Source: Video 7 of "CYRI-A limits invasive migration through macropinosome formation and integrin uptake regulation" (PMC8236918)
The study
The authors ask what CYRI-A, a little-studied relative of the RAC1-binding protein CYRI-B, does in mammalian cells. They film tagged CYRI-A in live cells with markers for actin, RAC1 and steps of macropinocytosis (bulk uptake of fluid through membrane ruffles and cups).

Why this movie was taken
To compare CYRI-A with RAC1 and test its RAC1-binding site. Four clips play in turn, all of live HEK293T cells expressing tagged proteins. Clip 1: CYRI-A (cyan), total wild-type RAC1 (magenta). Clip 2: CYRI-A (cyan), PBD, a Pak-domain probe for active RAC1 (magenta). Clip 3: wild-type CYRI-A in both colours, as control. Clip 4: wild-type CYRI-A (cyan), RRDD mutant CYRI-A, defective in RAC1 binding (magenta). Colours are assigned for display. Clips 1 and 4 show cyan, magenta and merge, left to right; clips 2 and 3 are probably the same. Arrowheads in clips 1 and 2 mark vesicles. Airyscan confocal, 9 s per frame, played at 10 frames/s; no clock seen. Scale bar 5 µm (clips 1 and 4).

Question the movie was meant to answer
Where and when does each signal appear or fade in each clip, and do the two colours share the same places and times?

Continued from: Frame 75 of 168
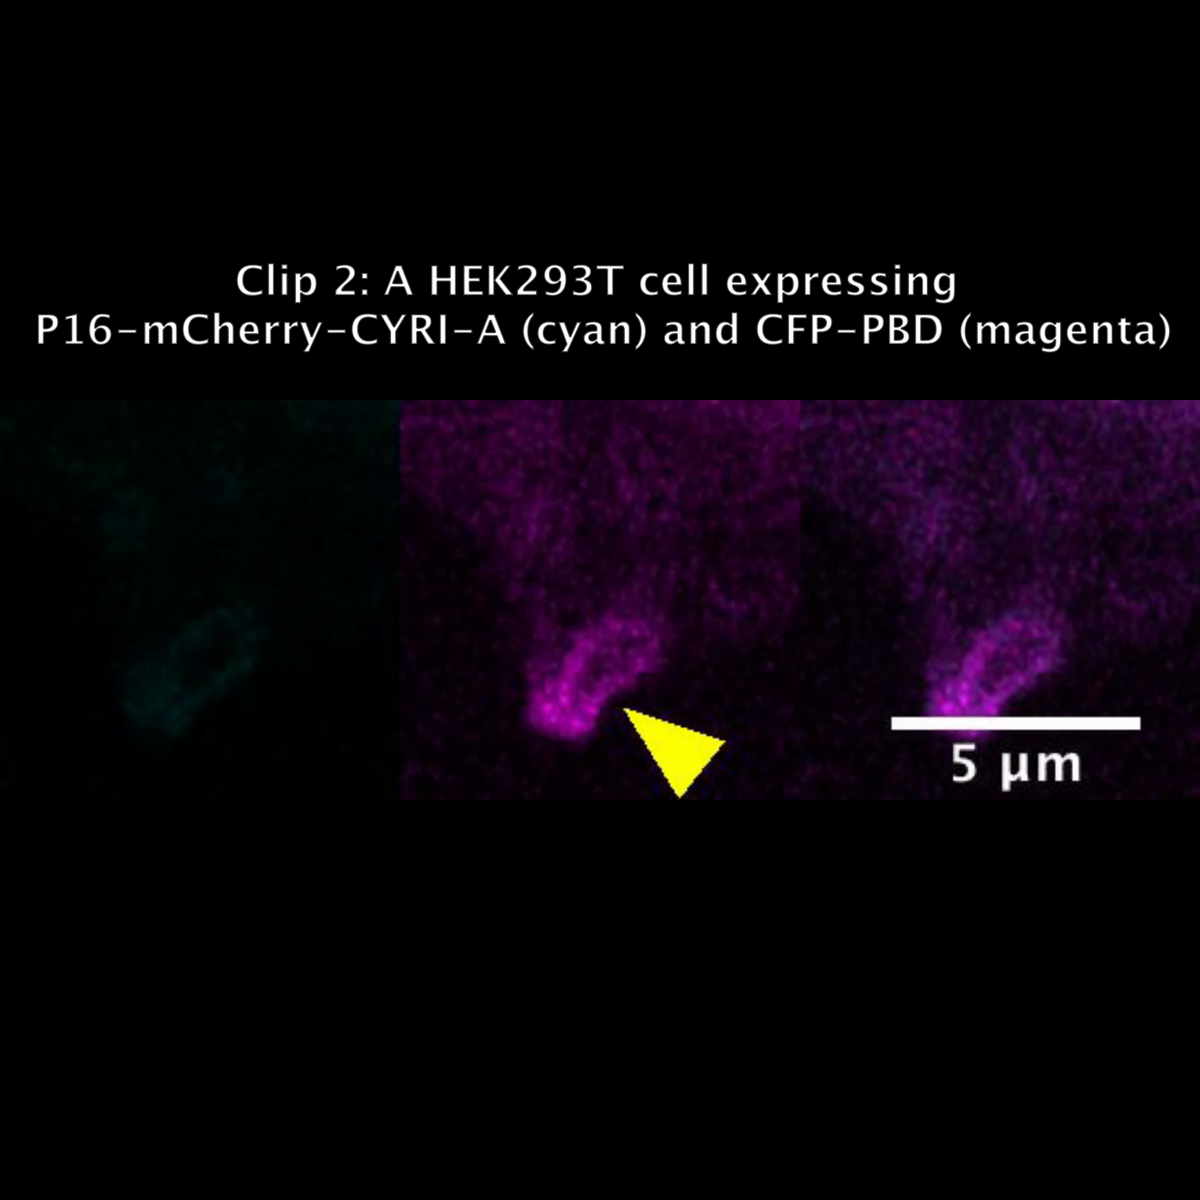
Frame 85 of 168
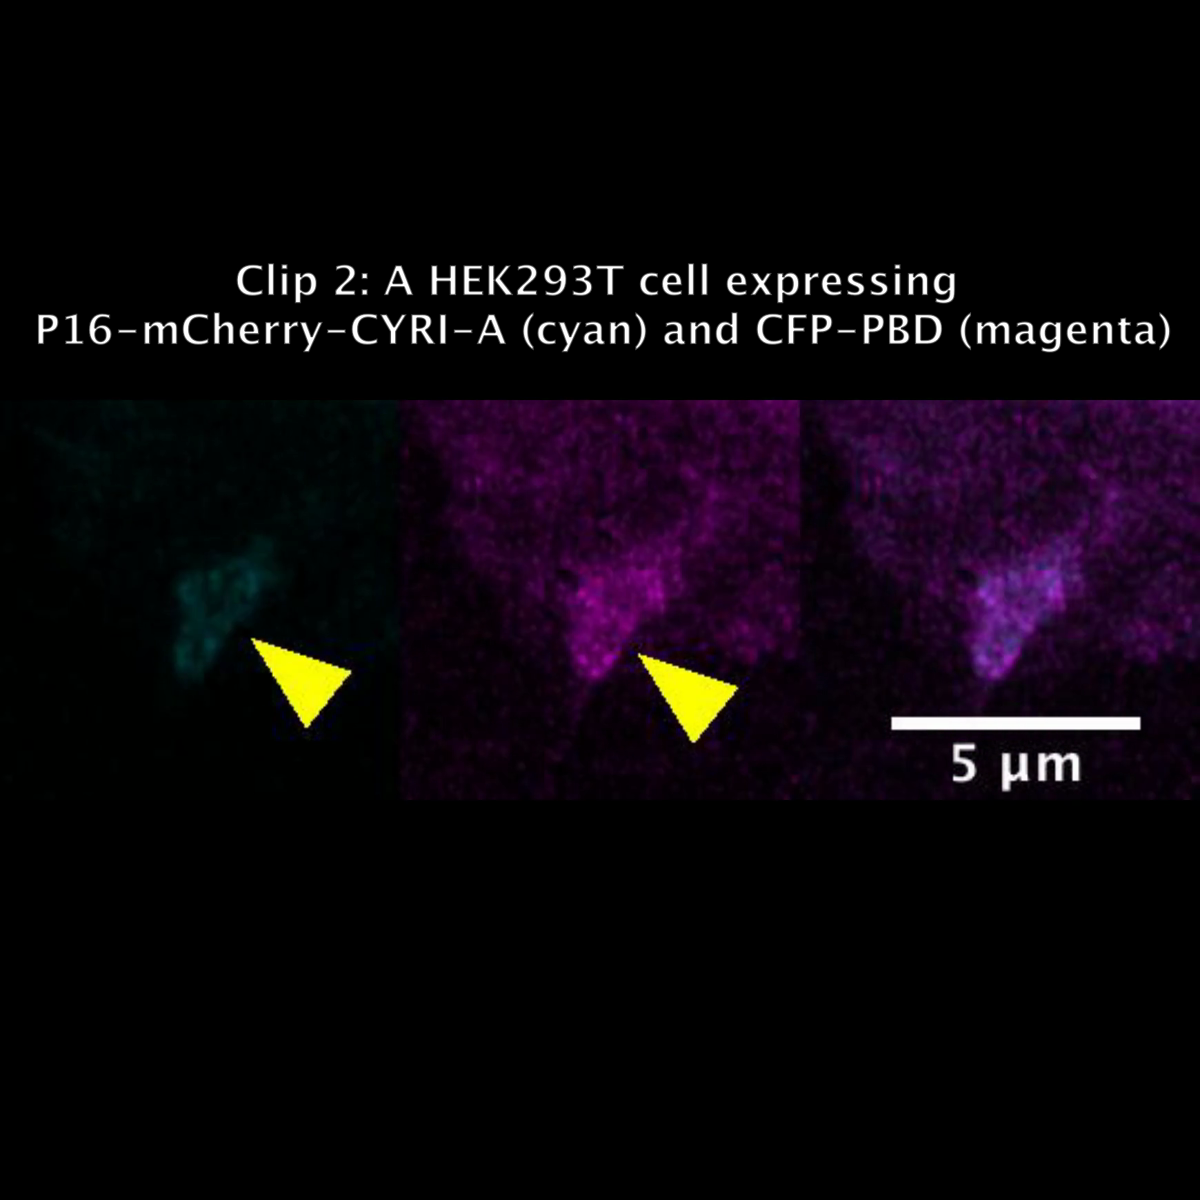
CYRI-A now loads more strongly onto the arrowed pocket, just as RAC1 signalling there passes through a dip and starts to recover. PBD, brightest at the pocket's outer end at 171 s, fades gradually to a minimum near 243–252 s and evens out along the rim, then turns up again at 261 s. CYRI-A holds a steady, dim outline through 243 s although PBD is falling, then roughly doubles by 261 s, over 18 s or less. The faint CYRI-A seen on the forming pocket was therefore a low-level phase, distinct from this stronger one.

Meanwhile the pocket shortens and draws toward the cell body, ending as a compact wedge with little visible lumen. This fits retraction and sealing, but membrane crowding or tilt could concentrate both signals. CYRI-A gains more than PBD, so recruitment probably contributes. The two do not track each other in proportion: PBD was higher at 171 s, when CYRI-A was about half as strong. Something besides the amount of active RAC1, perhaps closure or a lipid change, probably helps set how much CYRI-A binds.

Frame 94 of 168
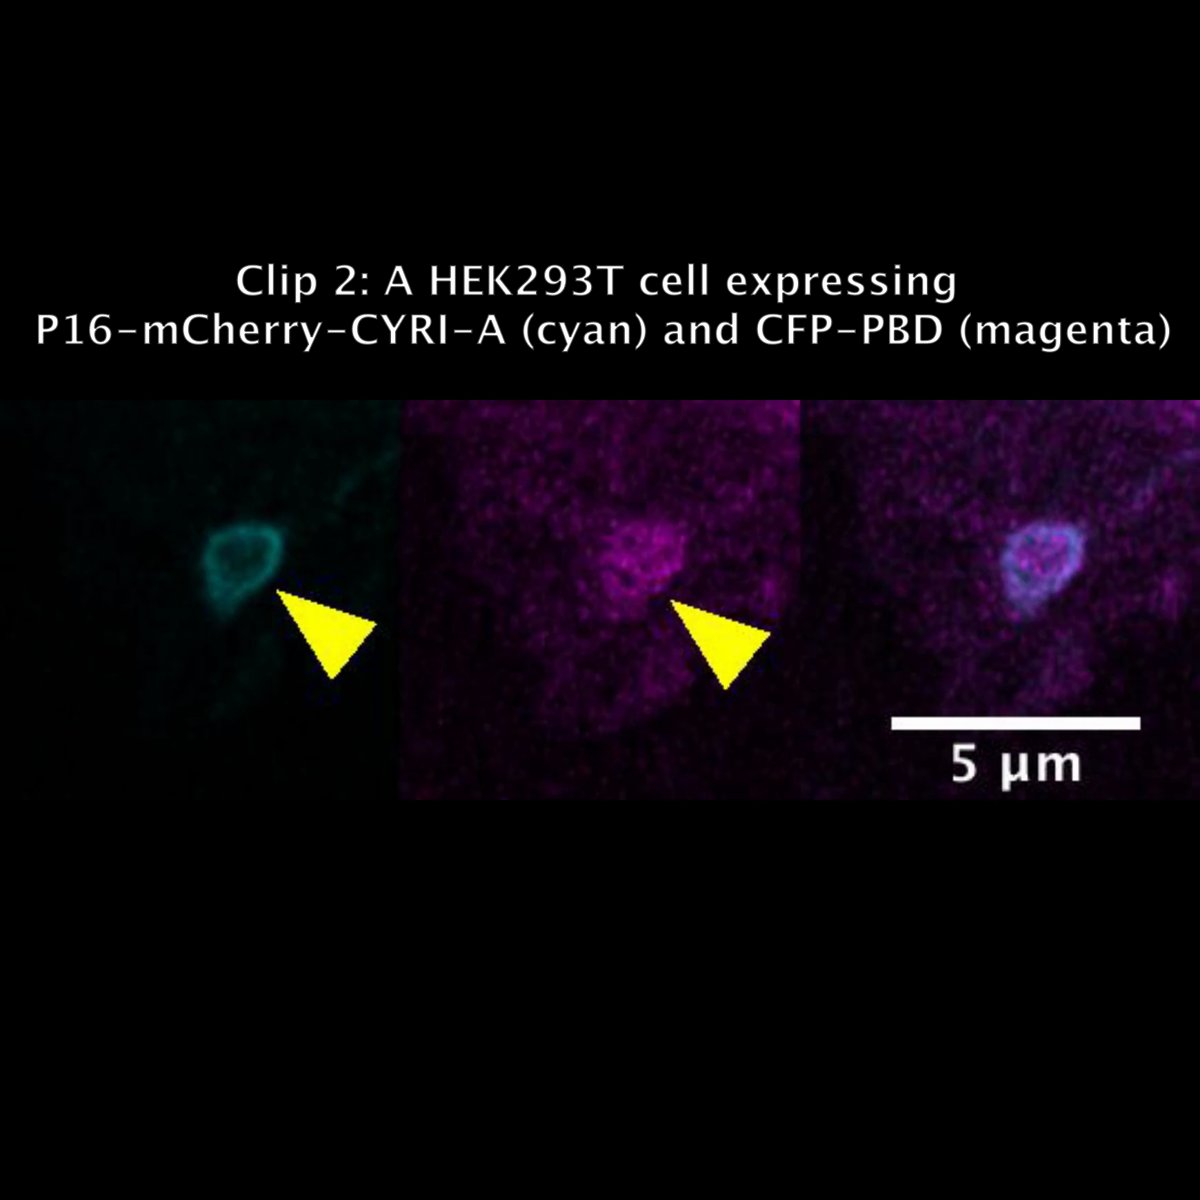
RAC1 signalling surges again on the pocket and then begins to shut down ahead of CYRI-A, extending clip 1's exit order to active RAC1. PBD and CYRI-A climb together to 279–288 s, so this second pulse of RAC1 activity may itself drive the strong CYRI-A loading. PBD stays high to about 315 s and declines from 324 s; by 342 s it has lost about half its excess and looks speckled, though still above the cytoplasm. CYRI-A holds near its maximum through 333 s and still forms a crisp rim at 342 s.

As PBD falls, the wedge rounds into a small vesicle with a visible lumen and moves inward, consistent with sealing and actin relaxation. Weak PBD now lies beyond it, so thin cytoplasm probably spreads past it. The order fits CYRI-A binding active RAC1 and helping end its signalling, but does not prove causation. The vesicle's inner end carries a short CYRI-A-bearing spike from 279 s, which lengthens at 324 s into a thin strand at least 2–3 µm long at 333 s; by 342 s only its far part remains. This looks more like a tubule pulling away than a fold. The close relative CYRI-B also marks tubules connected to such vesicles [PMC11219039].

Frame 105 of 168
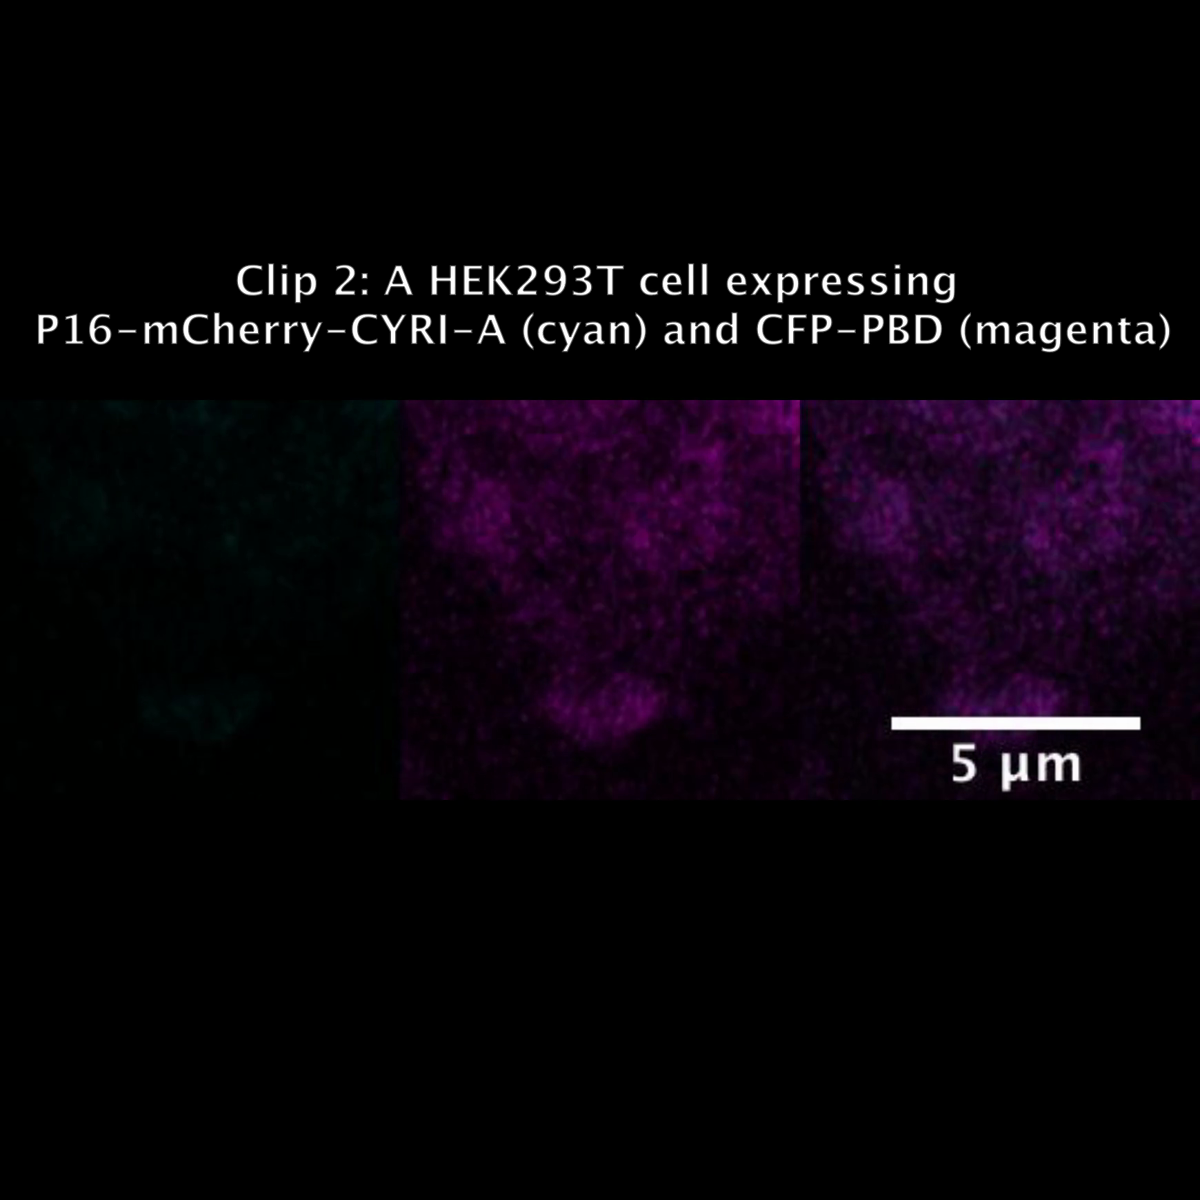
The macropinosome now sheds its CYRI-A, completing the sequence in which RAC1 signalling falls first and CYRI-A leaves second. At 360 s the vesicle is rounder and CYRI-A still outlines it, though already well below its peak, while PBD barely rises above the surrounding cytoplasm. By 378 s only a ghost of the CYRI-A rim remains, and by 387 s it is gone. Release is therefore gradual, taking about 40 s and trailing the fall in PBD by roughly 20 s, after a bright phase of about 95 s, longer than in clip 1. This fits CYRI-A losing its membrane anchor once active RAC1 drops, though the vesicle may also have left the optical section, since its lumen is no longer clear. The thin CYRI-A strand is gone by 360 s too.

The cell then seems to restart signalling elsewhere: PBD gathers at the protrusion tip from about 400 s, where it becomes a curved fold, and at a second edge patch from about 405 s, and the tip signal climbs to the end. CYRI-A rises only faintly there and outlines no rim, so these are probably early ruffles, although thicker cytoplasm would raise both soluble signals.

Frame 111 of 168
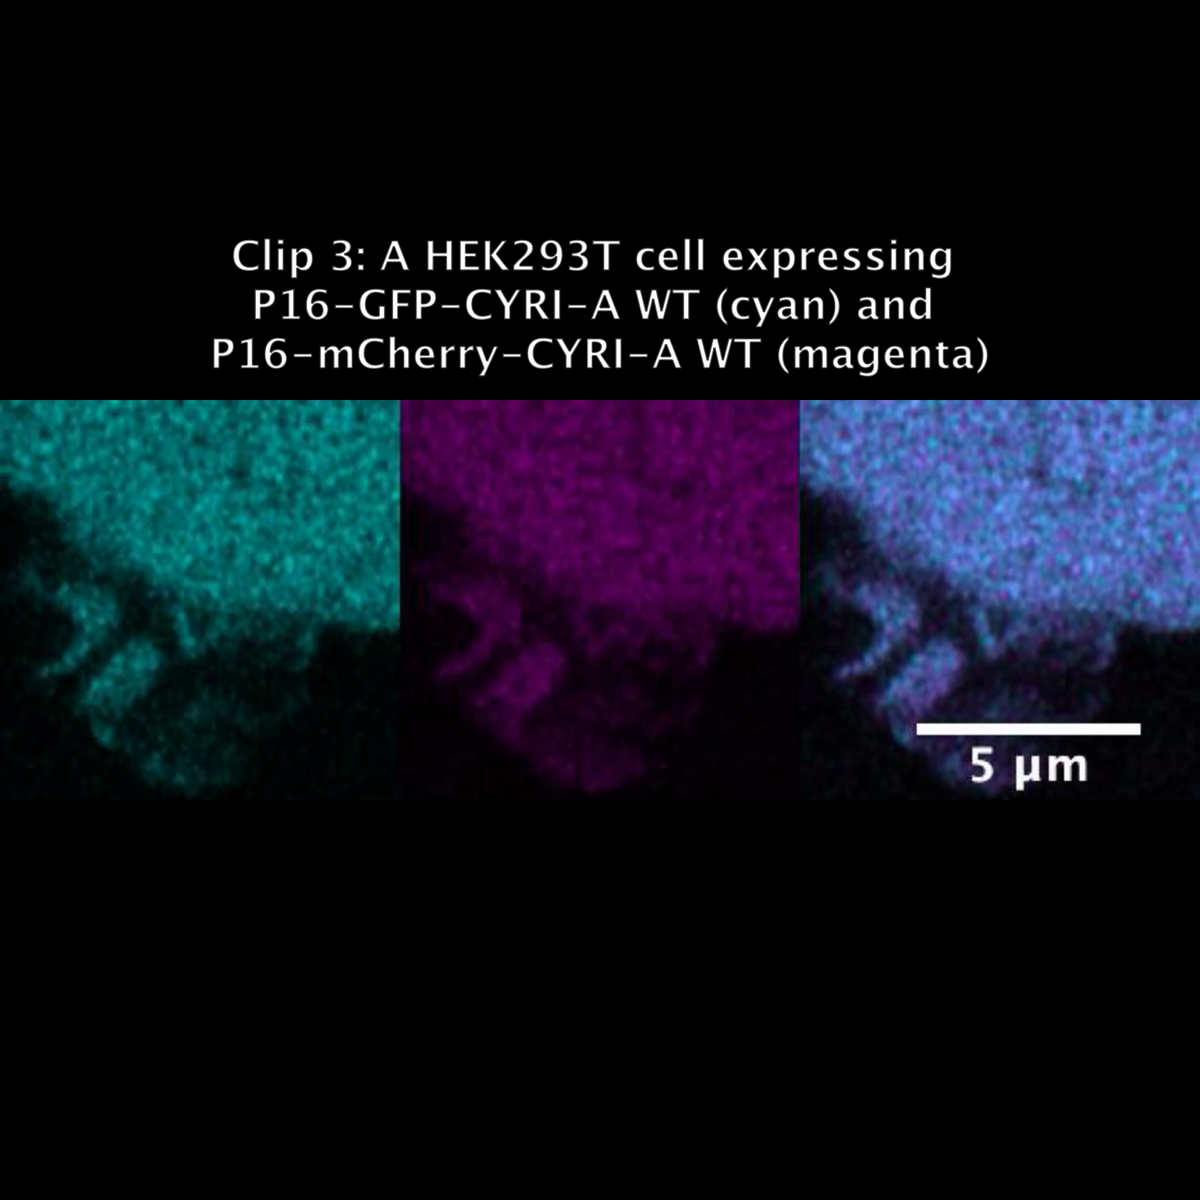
This is a third HEK293T cell, carrying two copies of the same protein, so any difference between the channels must come from the tags, expression or optics rather than from CYRI-A biology. It sets the baseline for the RRDD comparison in clip 4. P16 probably means that the tag sits inside the protein near proline 16, leaving the N-terminus free for lipid attachment.

Both versions are mainly cytosolic at this first view, filling the thick cell body and, more weakly, the same ruffled protrusions: a hooked fold, a brighter lobe beside it and a faint fan-shaped sheet. The lobe and folds are no brighter than the cell body, so cytoplasm could explain most of their signal. GFP-CYRI-A picks out some fold edges slightly more crisply, but mCherry-CYRI-A is dimmer and this is probably noise. No sealed vesicle yet has a clear CYRI-A rim, so matching positions are supported, but matching recruitment times remain untested.

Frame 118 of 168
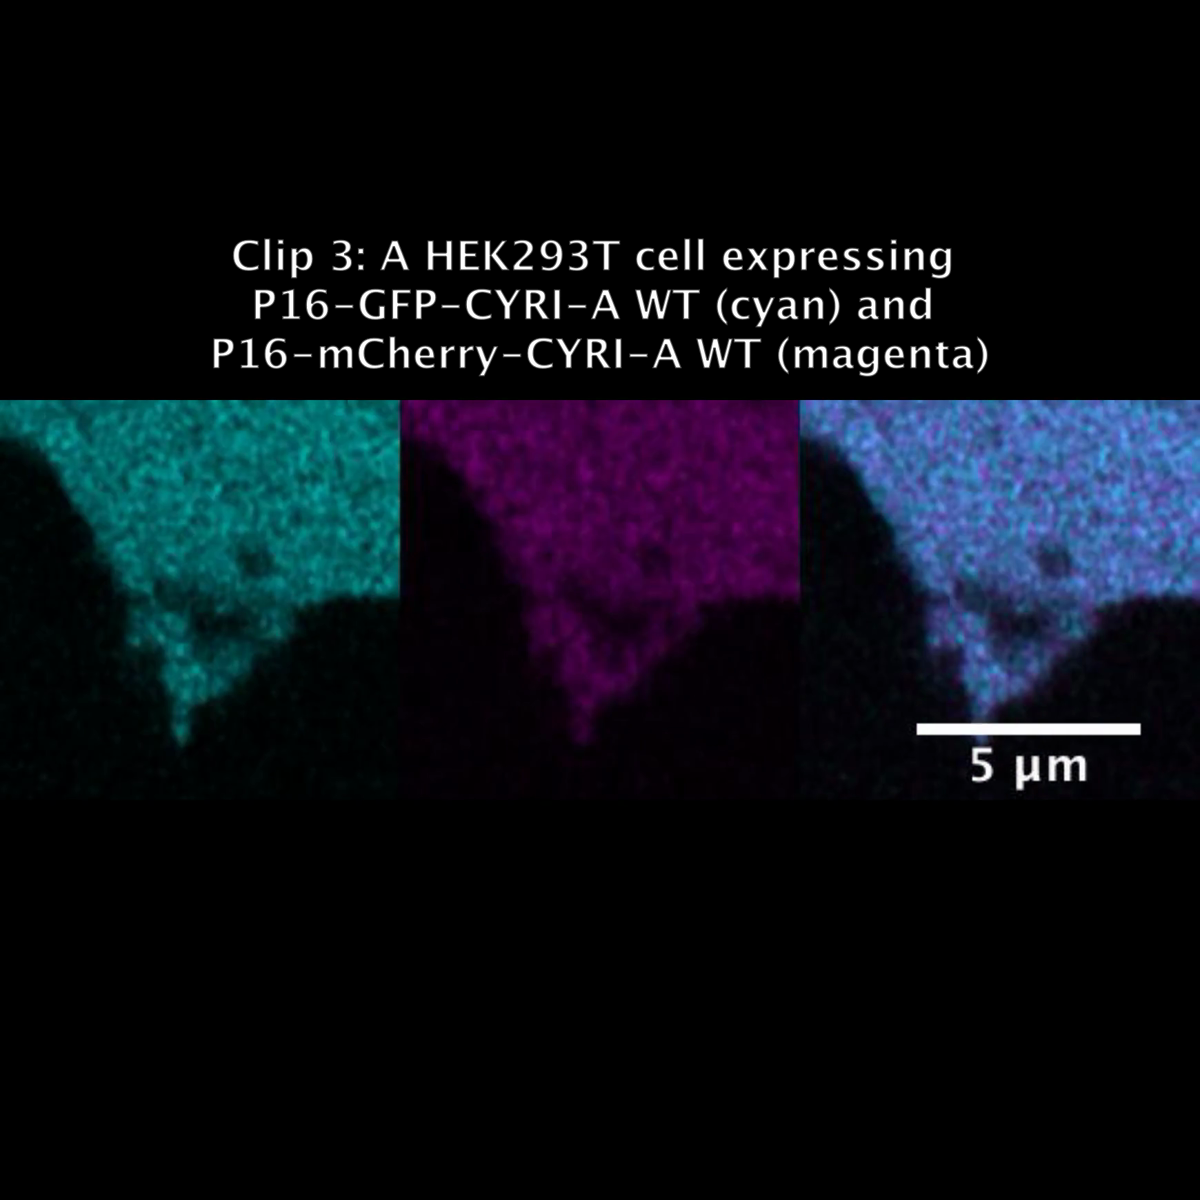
The two CYRI-A copies now load and leave the same macropinosome together, so within the 9 s sampling neither tag visibly shifts recruitment or release. Neither marks a rim 9 s after the first view. Both outline a vesicle about 1 µm across at the cell margin by 18 s, and both are very bright from 27 to 45 s. The mCherry copy is dimmer overall but follows the same course and rises to about three times its own cytosolic level, so a protein carrying this tag can show strong recruitment; any difference in the RRDD clip is less likely to come from the tag.

The vesicle flattens at 45 s, then rounds up inside the cell with a clear lumen at 54 s as both signals weaken. At 63 s both are gone, yet a dark lumen of similar size remains nearby, which favours CYRI-A release over focus loss. The bright phase of about 40 s resembles clip 1.

Alongside, a ruffle sweeps into a broad cup by 54 s and folds around a narrower pocket by 63 s, probably the next uptake attempt. Neither copy is enriched there yet, as expected if strong recruitment comes late.

